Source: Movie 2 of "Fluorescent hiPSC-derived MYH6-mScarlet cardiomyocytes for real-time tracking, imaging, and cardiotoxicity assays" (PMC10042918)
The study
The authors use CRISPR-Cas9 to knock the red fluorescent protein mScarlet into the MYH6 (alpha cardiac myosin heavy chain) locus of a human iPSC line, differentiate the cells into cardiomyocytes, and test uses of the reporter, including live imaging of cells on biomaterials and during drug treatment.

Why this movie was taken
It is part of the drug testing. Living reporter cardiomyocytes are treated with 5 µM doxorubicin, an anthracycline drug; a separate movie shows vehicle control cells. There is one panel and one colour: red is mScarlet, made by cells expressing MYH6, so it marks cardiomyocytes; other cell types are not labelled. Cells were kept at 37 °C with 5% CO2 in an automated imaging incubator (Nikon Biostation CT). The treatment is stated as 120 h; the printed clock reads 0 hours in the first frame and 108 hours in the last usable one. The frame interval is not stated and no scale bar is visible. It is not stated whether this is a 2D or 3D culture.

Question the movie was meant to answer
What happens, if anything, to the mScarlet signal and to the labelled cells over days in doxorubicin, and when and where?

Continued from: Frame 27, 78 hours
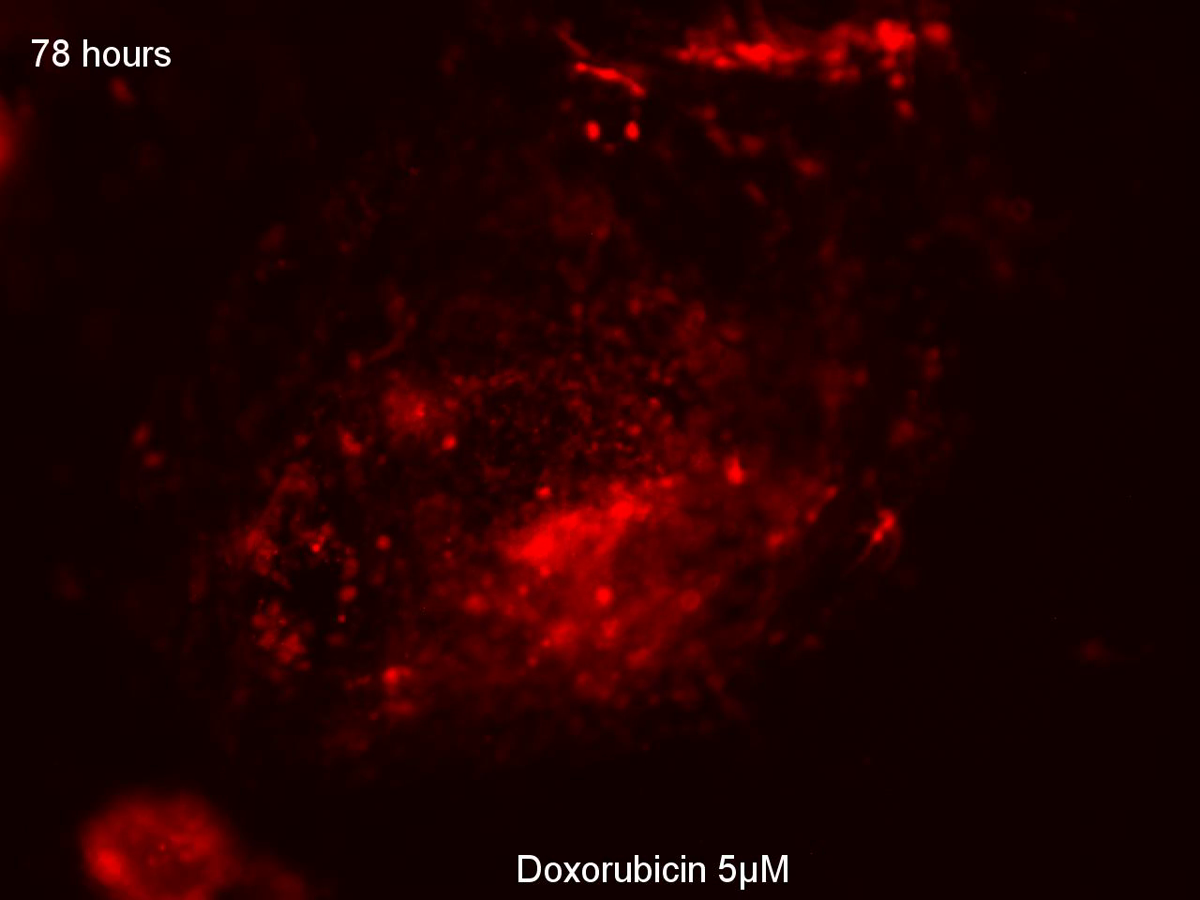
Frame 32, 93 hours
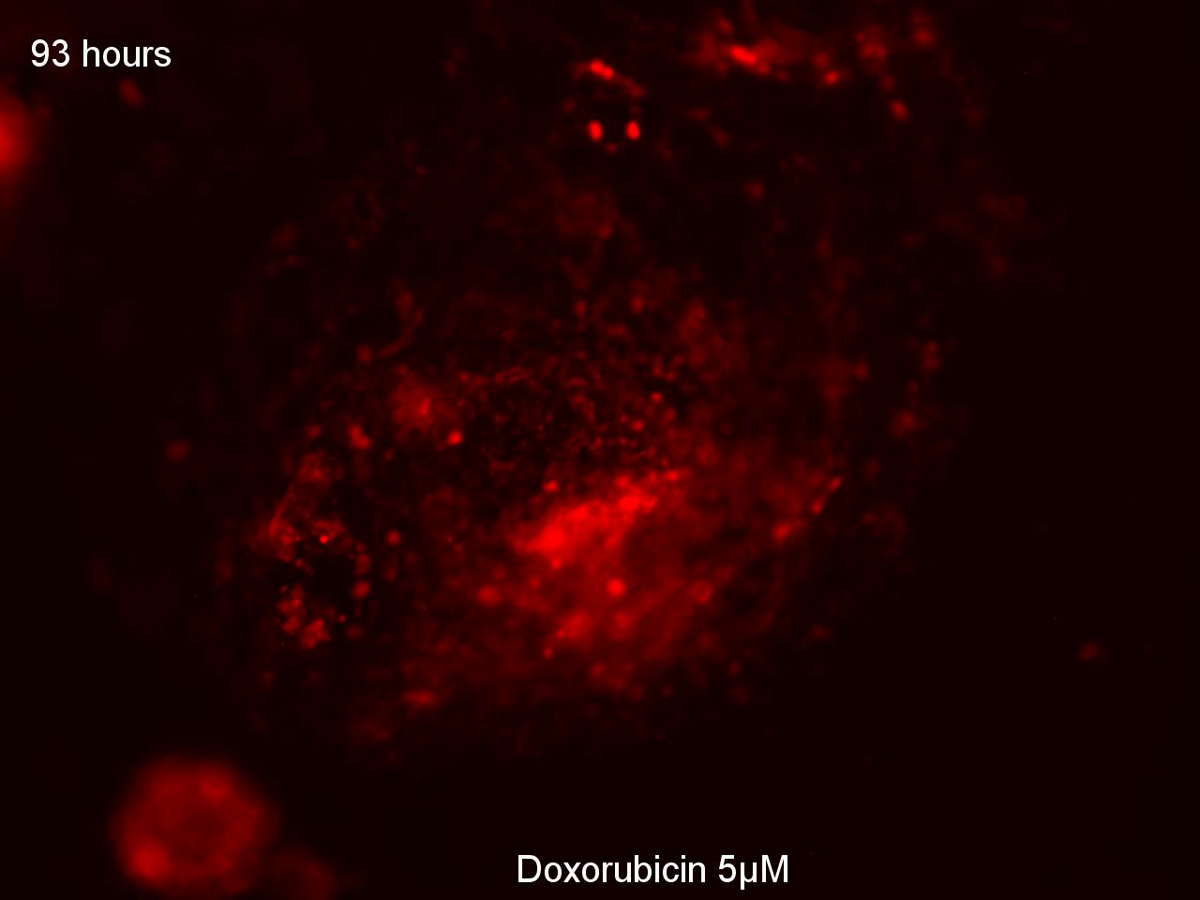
The culture has reached a slow terminal phase: its remaining bright cardiomyocytes drop out singly while the recoiled residue around them settles. A bright body beside the core is gone by 84 hours and another at the lower border by 87. The star-shaped cell on one flank, still bright with fine processes at 90 hours, is lost by 93. These one-interval losses again favour rupture or detachment. The upper-border band instead dims and breaks up over most of the interval, so leakage, falling mScarlet or defocus could contribute there. The paired round bodies nearby stay bright, arguing against a general signal drop.

The core nearly keeps its brightness and shape and goes on creeping in the direction of its swing at 78 hours, more slowly with each interval. Displacement is graded: largest for the rounded clump and adjacent flank, smaller in the core, almost nil on the opposite flank. The clump's step likewise falls to about half or less between 84 and 93 hours. A graded, decelerating creep fits a still-connected remnant of dead cells and matrix relaxing after a release, rather than stage drift. Surviving unlabelled cells could still pull as well. No cardiomyocyte recovery is visible.

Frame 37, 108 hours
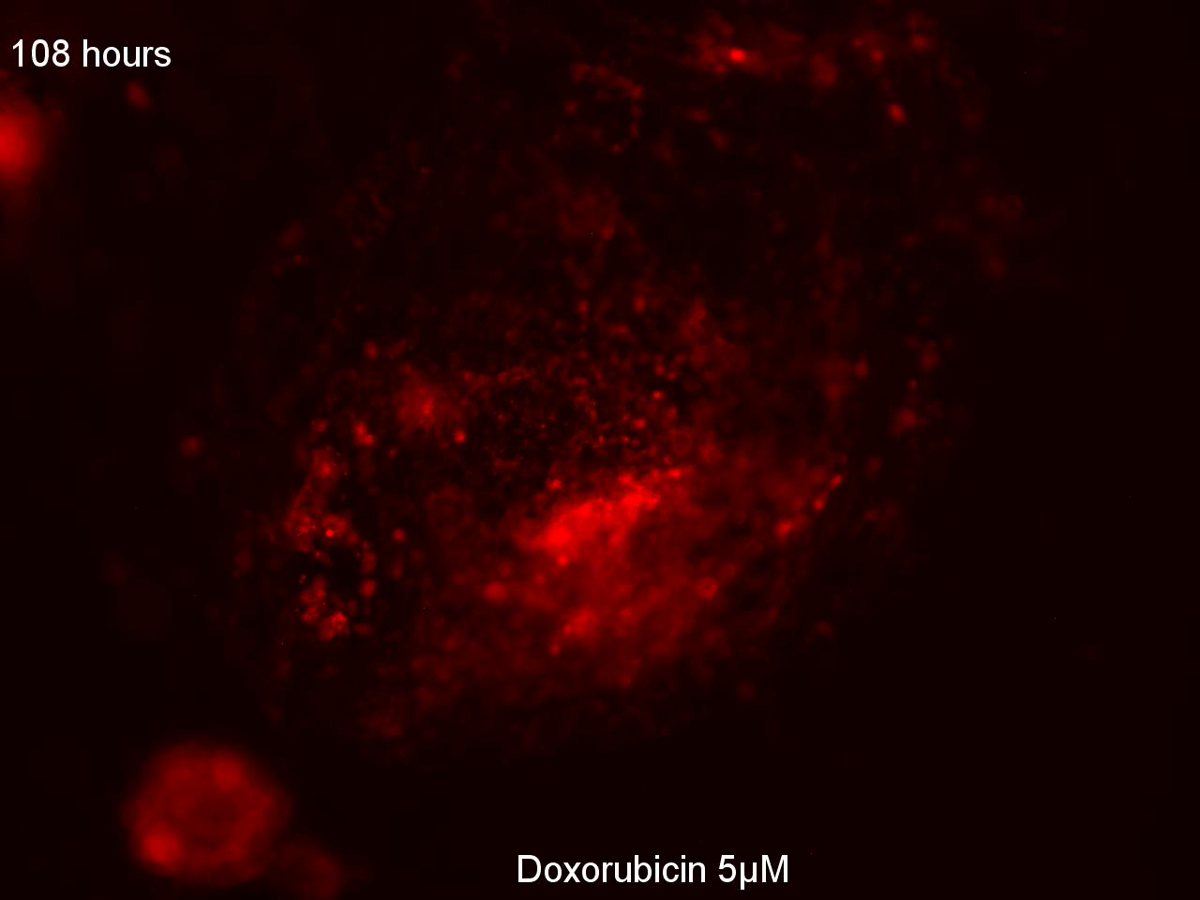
The last compact, bright cardiomyocytes in and around the mass now fail, each holding its mScarlet until an abrupt loss. The small bright streak at the upper border dims by 96 hours, a body at the lower border is gone by 102, and one on the core and the isolated cell on the far flank by 105. The paired round bodies last longest: one has begun to dim by 105 hours, and both are gone at 108. Their near-shared timing suggests a linked fate, perhaps joint detachment, though rupture is equally possible. The core loses only a few percent of its brightness meanwhile, which again argues against a general signal drop.

The near flank and the rounded clump keep creeping inward by small steps while the core hardly moves. This continues the slowing relaxation seen earlier, with residual tension or surviving unlabelled cells as possible sources.

The clump and core still fluoresce, but persistent signal here cannot be equated with viability. Over 108 hours no labelled region convincingly recovers. In the study's vehicle movie, cardiomyocytes imaged over the same hours keep their signal and their clusters, which supports the drug as the cause of the loss, though that is a single, different field.

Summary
Human iPSC-derived cardiomyocytes make mScarlet from the MYH6 locus, so signal depends on past cardiac gene expression and on cells intact enough to retain the protein. In other work, doxorubicin kills human stem-cell-derived cardiomyocytes with apoptotic and necrotic features, through topoisomerase II beta and mitochondrial damage (PMC4855185); immature ones may rely more on the alpha form (PMC6584544). Here the tissue holds together for about 9 hours, then sparse marginal cells bead and disappear by 12-15 hours. The lobed cluster loses much of its lower half between 15 and 18 hours, and the main mass erodes from about 21. At 42 hours the lower mass abruptly draws together, probably as tension gathers a loosening sheet. Collapse follows by 45-48 hours, leaving mainly rounded cells, and most of those in the upper mass vanish by 57. The remaining bright bodies drop out until 105-108 hours. Meanwhile the remnant is dragged sideways, shifts suddenly at 69-72 and 75-78 hours, and then creeps ever more slowly. A dim core and a displaced rounded clump still fluoresce at the end, with no convincing recovery.

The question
The movie answers this largely. Labelled cardiomyocytes lose signal and organisation from margin (12-15 hours) to clusters (15-30), with the steepest loss at 42-48 and slow attrition to 108. The frames at 0, 30, 48, 78 and 108 hours show this sequence. Brightly labelled area falls from about a third of the field to under 4%, whereas in the vehicle movie cardiomyocytes keep their signal and clusters throughout, arguing against bleaching or culture conditions as the cause. Rounding, fragmentation and abrupt loss favour death or detachment over MYH6 shutdown alone, but no viability marker confirms it. Saturation hides early changes in the core, and defocus or doxorubicin's own fluorescence may affect late signal. The timing is not universal: in the study's other movie at the same dose, cells round and fragment but several stay bright beyond 108 hours.

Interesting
First, many isolated cells stay bright, then vanish within one or a few intervals, at times spread over days. Cells may cross a damage threshold individually, with neighbours or drug access setting the delay. I am fairly confident of the pattern, but not its cause. Single-cell tracking with caspase and membrane-integrity dyes, at different seeding densities, would test it.

Second, the sheet stays under tension after most bright cells are gone. It compacts just before collapse, its core drifts toward the lobed-cluster side until about 75 hours, then swings back at 78 as the clump jumps into view, and slows like a relaxing material. Anchorage failing outside the view would explain this; a jolt to the dish could have set it off. The movement is clear; its source is a guess. A wider field, labelled fibroblasts, traction force microscopy and late myosin inhibition would separate these.

Third, the core streak loses only about a fifth of its brightness from 60 to 108 hours, and the rounded clump still glows at the end. These could be survivors, dead residue or drug fluorescence; I am unsure which. Viability staining, drug washout, spectral imaging and doxorubicin-treated cells lacking the reporter would tell.

